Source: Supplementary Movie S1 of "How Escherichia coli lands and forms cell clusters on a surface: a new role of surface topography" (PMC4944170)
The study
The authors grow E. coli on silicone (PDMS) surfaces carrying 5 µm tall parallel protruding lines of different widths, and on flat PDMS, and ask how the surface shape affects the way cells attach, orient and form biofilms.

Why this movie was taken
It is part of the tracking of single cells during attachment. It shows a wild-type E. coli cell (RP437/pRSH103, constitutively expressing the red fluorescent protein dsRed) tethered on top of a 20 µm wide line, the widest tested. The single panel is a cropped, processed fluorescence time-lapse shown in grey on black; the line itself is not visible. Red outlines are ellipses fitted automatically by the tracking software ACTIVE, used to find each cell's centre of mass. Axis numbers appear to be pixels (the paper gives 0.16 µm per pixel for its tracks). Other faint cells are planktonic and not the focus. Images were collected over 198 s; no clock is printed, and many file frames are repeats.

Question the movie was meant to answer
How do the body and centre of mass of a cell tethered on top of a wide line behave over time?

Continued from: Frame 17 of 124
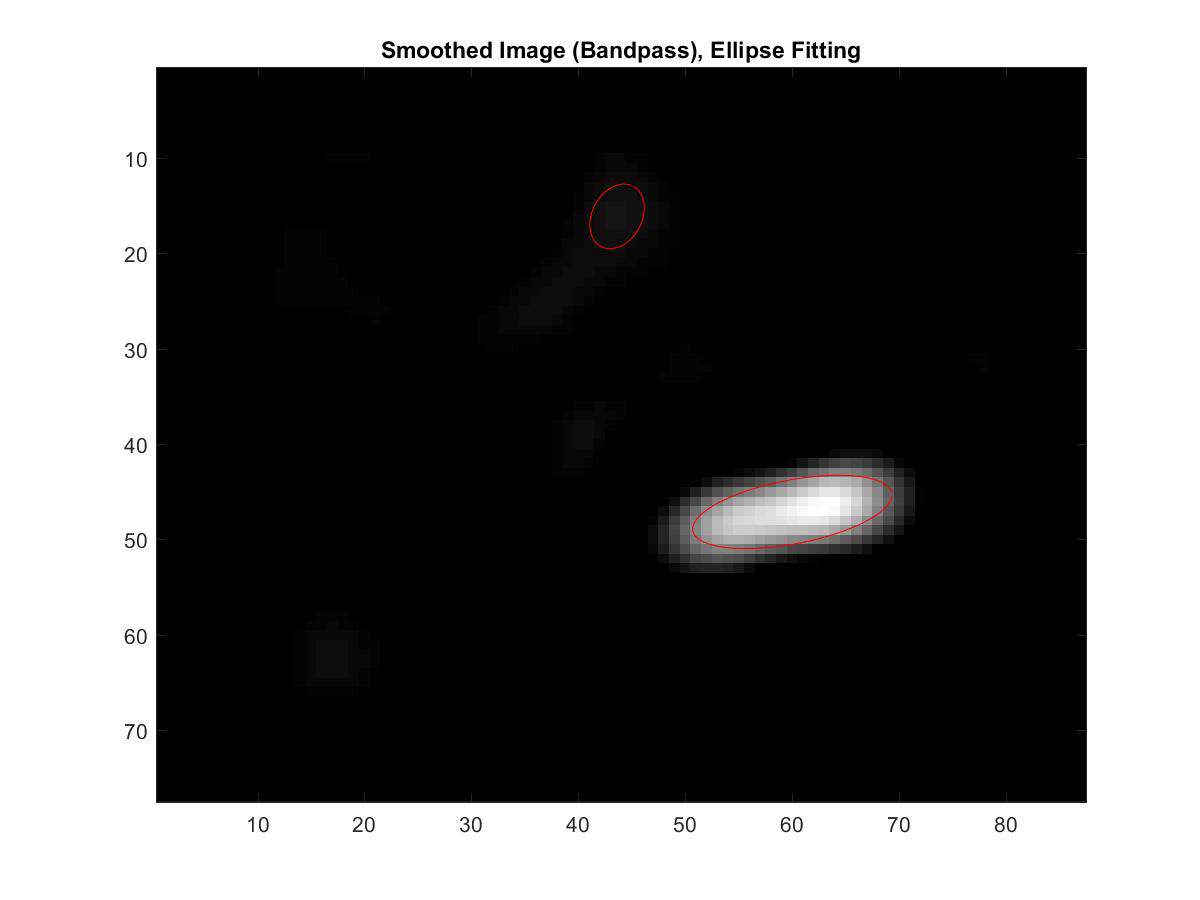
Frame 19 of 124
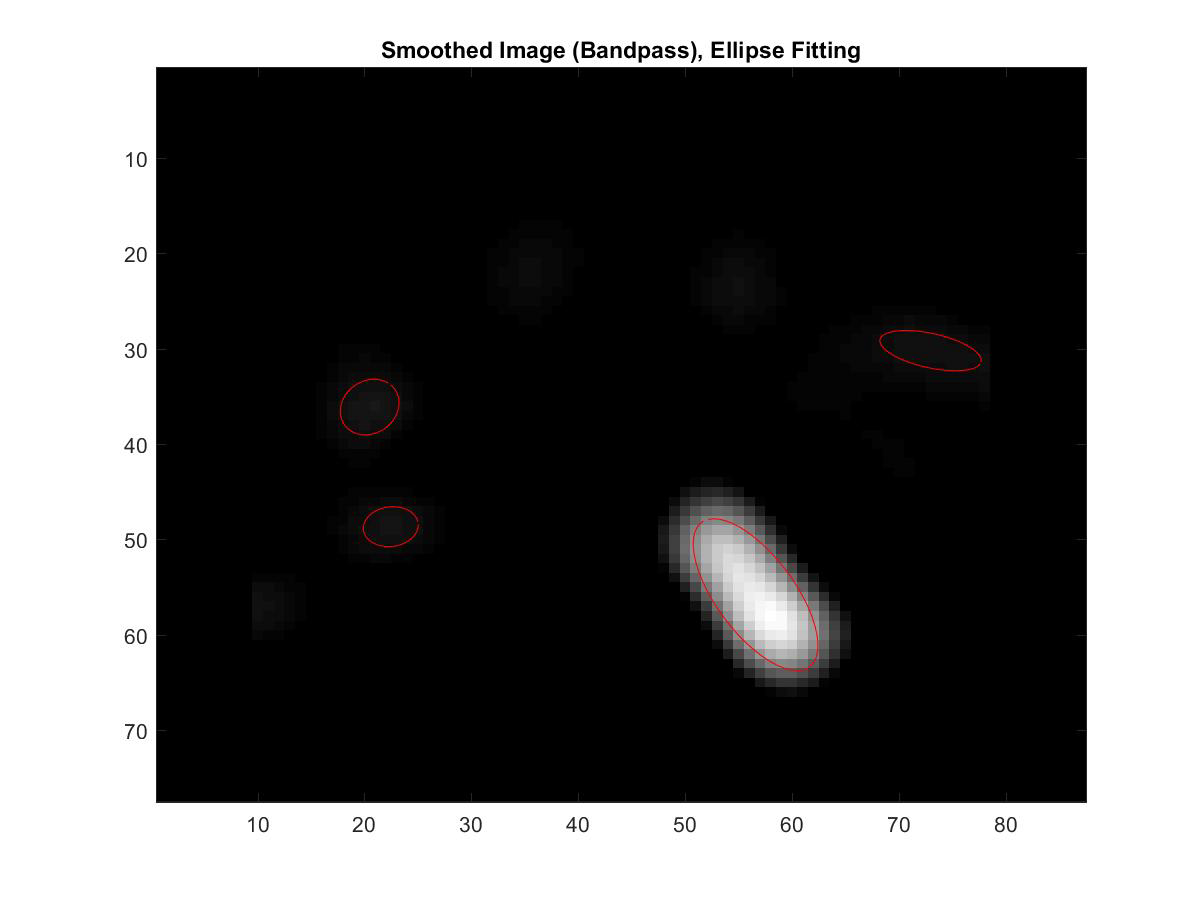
The cell remains hinged near the same pole, and its body turns in one apparent direction, barely at first and then strongly. The free end moves about 10–15°, then about 55°, while the held pole stays within roughly 0.3 µm. The centre of mass shifts by about 0.3 and then 1.2 µm, following the body around the anchor rather than drifting across the line top.

The second shift is slightly shorter than a hinge at the very tip would give, and the held end moves slightly the opposite way. The anchor may therefore lie a few tenths of a micrometre inboard, although this is near the limit of the ellipse fit. A motor slowing or pausing briefly could explain the uneven steps, as could passive swinging or unseen whole turns.

The fitted length stays near 3 µm and the dsRed peak remains in the free half, so any tilt changes little. The rod looks somewhat wider after the large swing, possibly from movement during exposure or a small focus change.

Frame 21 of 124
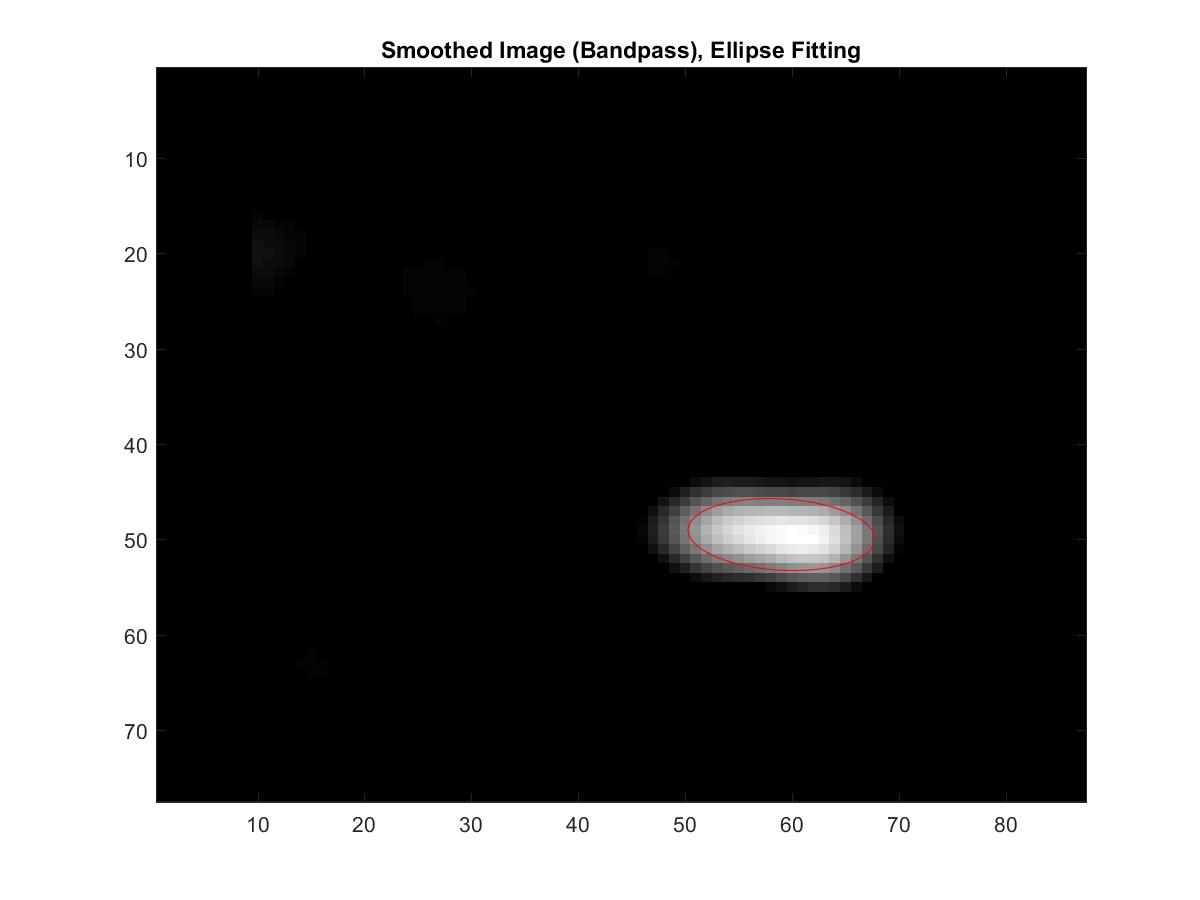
The cell stays tethered by the same pole and makes two more swings in one apparent direction, about 18° and then 35°. The held pole moves no more than about 0.2 µm, while the centre of mass is carried roughly 0.4 and then 0.7 µm along an arc. These paths are close to a half-length radius, so the anchor lies at or very near the pole, which weakens my earlier suggestion that it might sit inboard.

The unequal steps could come from a motor turning against varying drag, passive swinging or hidden whole turns. The fitted length dips from about 2.9 to 2.5 µm and recovers to 2.8 µm, suggesting a brief tilt out of the plane. The dsRed peak stays in the free half with no mid-body dip, giving no support for division. The free end finally bulges toward the side it came from, perhaps because it moved during the exposure.

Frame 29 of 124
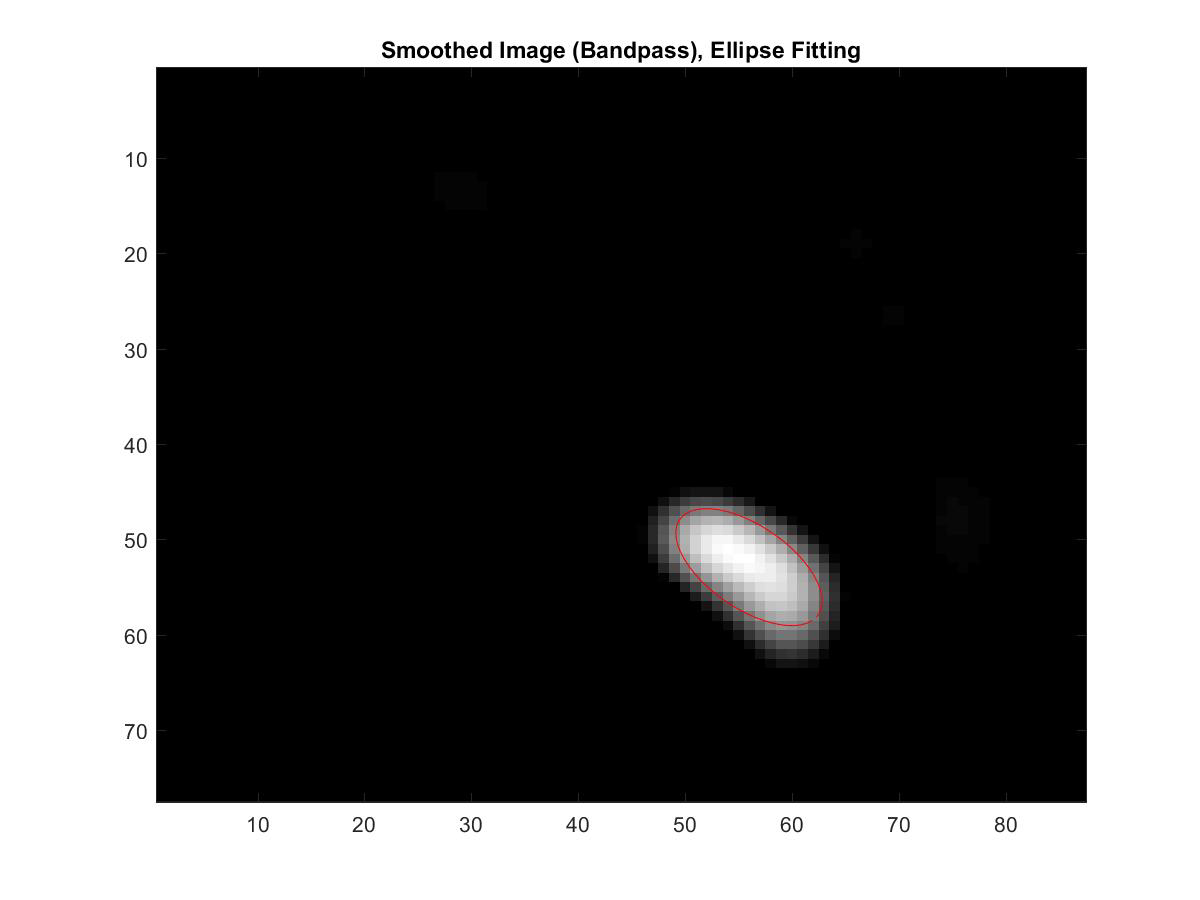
The cell remains on the same polar tether, but its free end swings back and forth rather than going steadily round. It turns about 5° one way, 13° back and 20° forward, reverses through about 65°, barely moves, returns about 30° in two smaller steps, then swings back about 30°. The held pole stays within roughly 0.3 µm, so these turns carry the centre of mass along short arcs, up to about 1.4 µm in the largest step.

All the headings here fall within a sector of about 65°. A motor spinning the body freely and sampled at random would probably scatter them around the circle, so this stretch favours restricted swinging, by motor reversals against a stiff or partly hindered tether, or passively around a polar adhesin.

Early in this stretch the held half briefly dims while the free end stays bright and bends, so the ellipse misses the held half. At the end the dsRed peak shifts to the anchored half, while the free end dims and bends outside the fitted ellipse. In both cases the body has probably tipped out of focus or moved during the exposure.

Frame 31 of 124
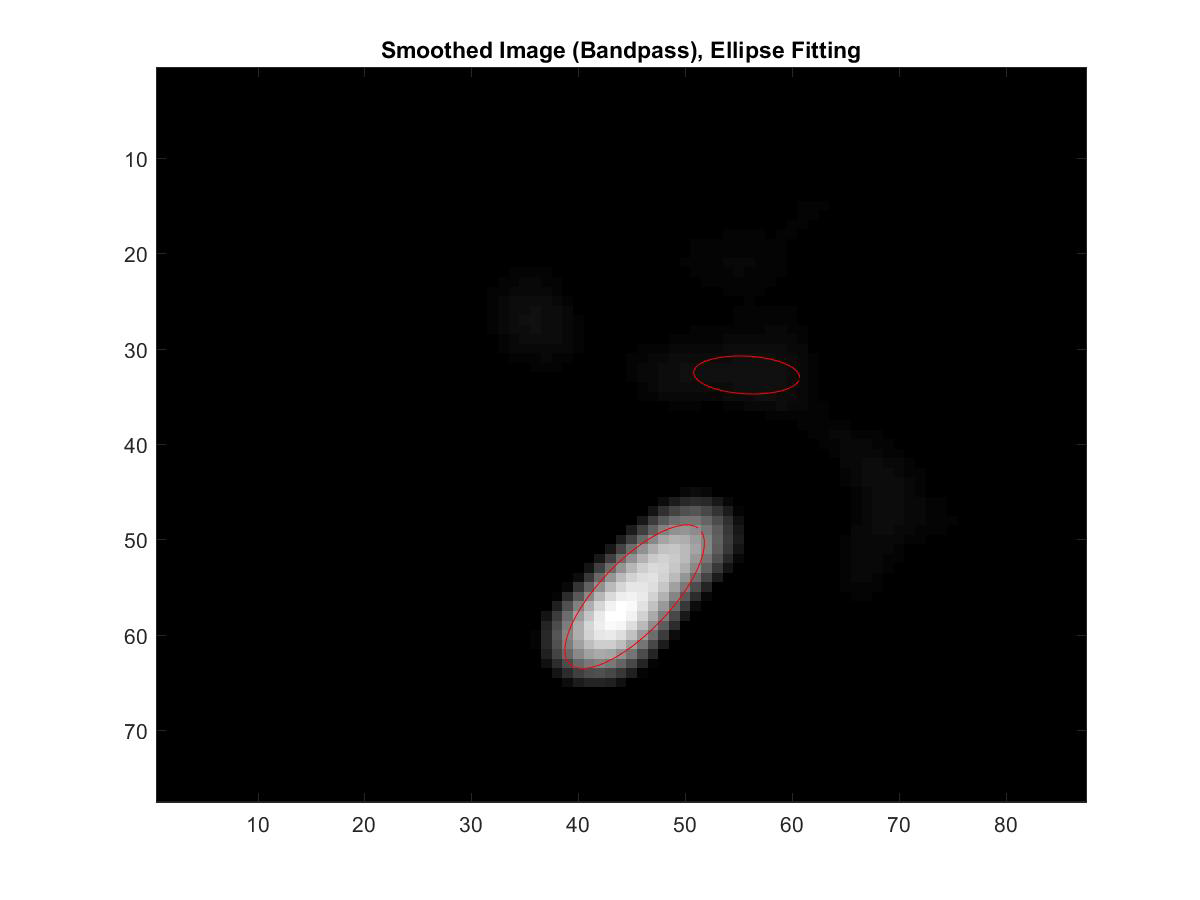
The cell is still hinged at the same pole and now swings in one apparent direction, about 45° and then another 45°. The held pole stays within roughly half a micrometre, while the centre of mass moves about 0.9 µm along the arc in each step. This 90° sweep goes beyond the 65° sector I took as a sign of restricted swinging, so any hindrance was temporary or not a fixed barrier. A motor running one way, a passive swing or hidden whole turns remain possible.

The free end is bright again, the dsRed peak has returned to that half, and the fitted length recovers from about 2.6 to 3.0 µm. The earlier bend was therefore not a lasting shape change. It pointed the way the cell then swung, which fits movement during the exposure, with or without tilt.

A faint curved streak, partly fitted by the tracker, lies beyond the held pole on the side away from the body. It may be planktonic cells moving during the exposure. It also bends around the held pole at about the free end's reach, so a brief sweep by the tethered cell, or haze shaped by the image filter around a bright cell, cannot be excluded.

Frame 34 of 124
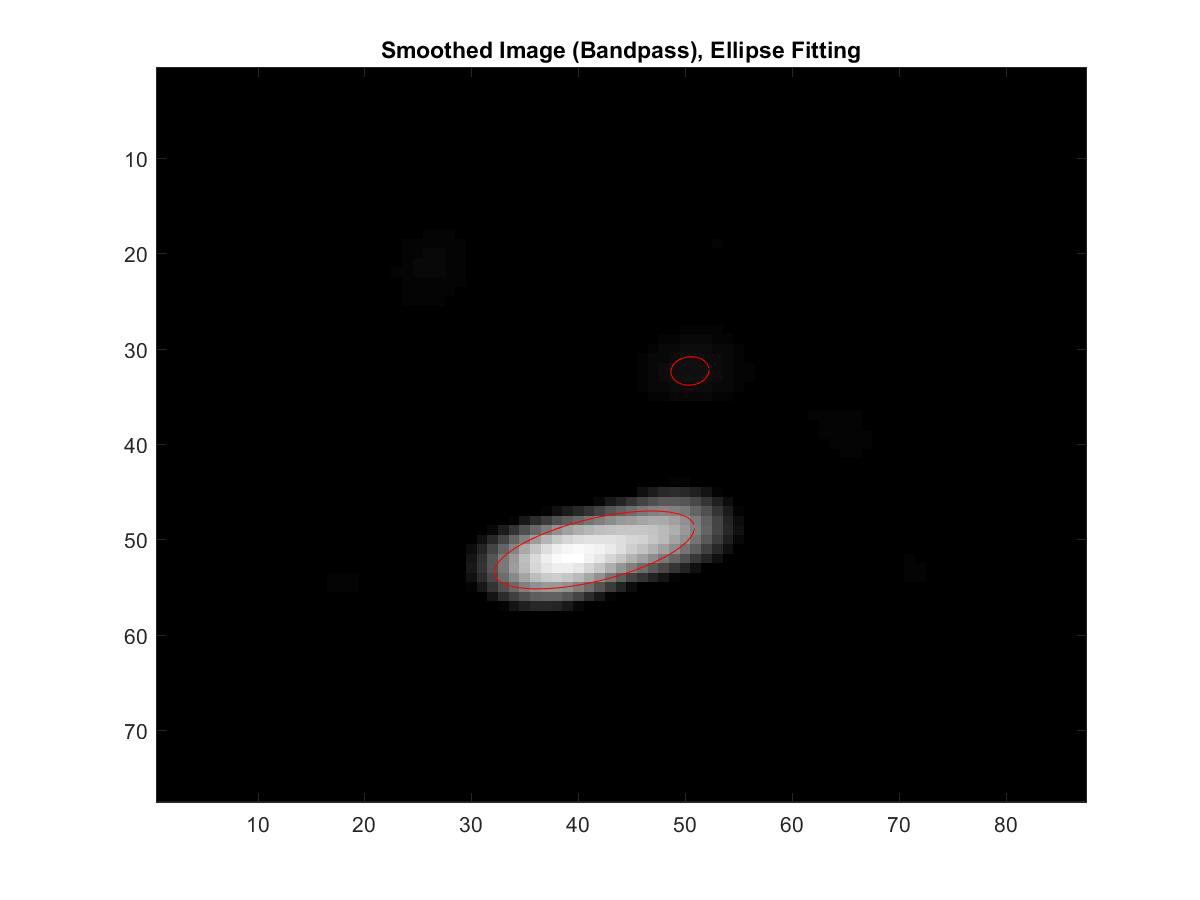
The polar tether still holds and the cell swings in smaller steps, about 14° one way, roughly 8° back, then about 30° forward again. The held pole stays within about 0.2 µm, and the centre of mass moves only about 0.4, 0.3 and 0.7 µm per step, as expected for a rod hinged at or very near its tip.

The brief return is close to the precision of the ellipse fit, so it is weak evidence for a motor reversal. Steps this small are within what Brownian turning about a polar adhesin could probably produce over a second or two, whereas the earlier 90° jumps are harder to explain that way. A motor turning haltingly, surface drag or hidden whole turns would also fit.

The fitted length dips from about 3.0 to 2.7 µm and then reaches 3.1 µm, suggesting at most a slight tilt. The dsRed peak stays in the free half, with no mid-body dip to suggest division.

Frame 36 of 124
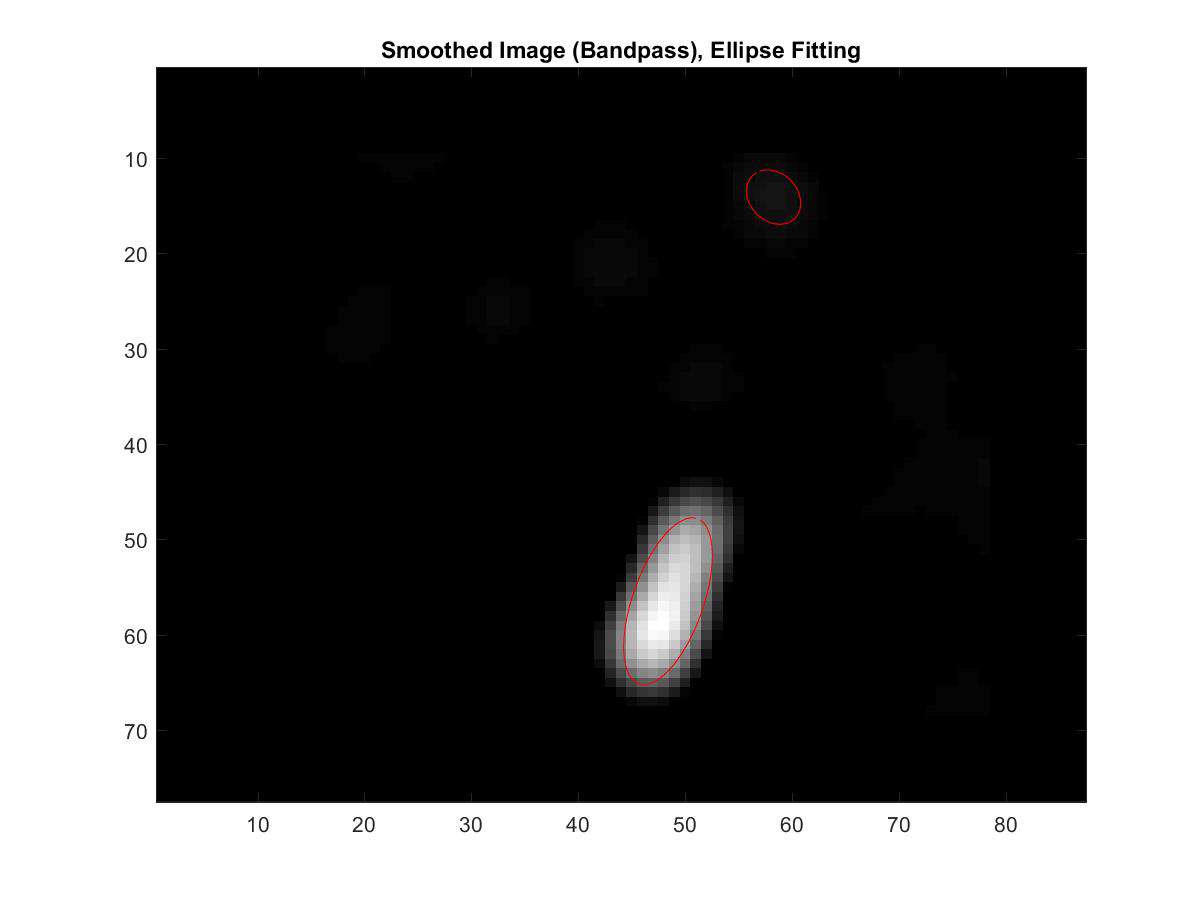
The cell almost holds its heading, then makes a large swing about the same polar tether, so the smaller steps I described last did not mean it was settling onto the silicone. The body turns only a degree or two at first, shifting its centre of mass by less than 0.2 µm. It then swings about 60° (or the complementary way round), carrying the centre roughly 1.3 µm. The held pole stays within about 0.2 µm, as a hinge at or very near the tip requires.

A motor pause or brief drag followed by renewed turning would explain this stop-and-go pattern, but so would a whole turn hidden in the first step. Brownian turning alone would probably seldom cover 60° so soon after a small step, though flow could help.

The fitted length falls from about 3.1 to 2.7 µm during the near-still step, then recovers to 2.9 µm, hinting that the body can rock slightly even while its heading is steady. The dsRed peak remains in the free half.

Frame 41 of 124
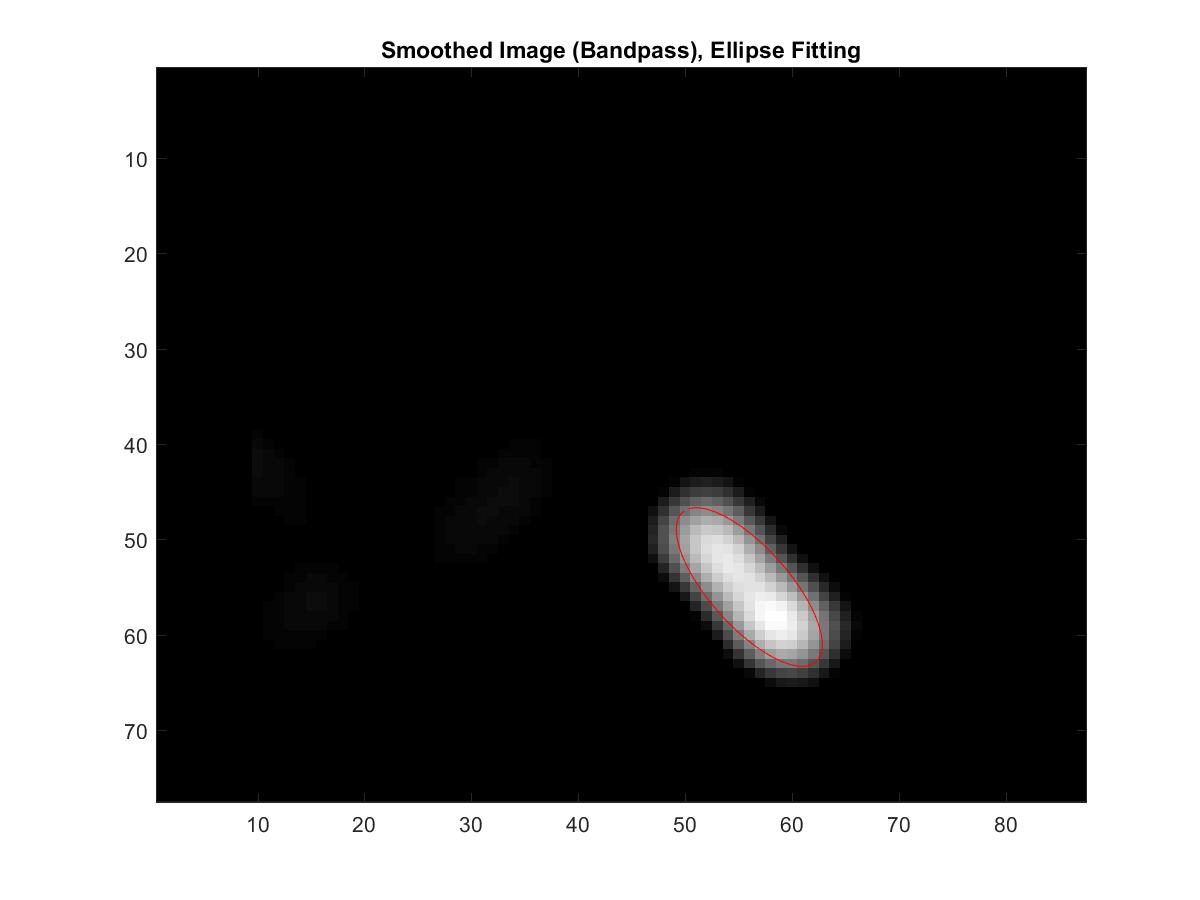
The cell stays on its polar tether but mostly rocks within a narrow arc before making one wide swing. Its free end alternates by roughly 25°, 22°, 15° and 17°, returning to nearly the same heading every second step, then sweeps about 55° past this arc. The centre of mass moves about 0.5–0.7 µm per rocking step and 1.4 µm in the last.

Five successive headings within about 25° would be unlikely if a motor were spinning the body freely, so restricted swinging is favoured here. Brownian turning about a springy tether or polar adhesin could probably produce the rocking, as could short motor reversals. The final swing shows that any restraint gave way or was weak; motor torque or flow may have helped.

The held pole shifts outward about half a micrometre once, as the dsRed peak moves to that half and the fitted length rises from 2.9 to 3.4 µm, then it comes back. The tether is therefore probably slightly compliant and lets the body tilt. The dsRed peak returns to the free half by the end.

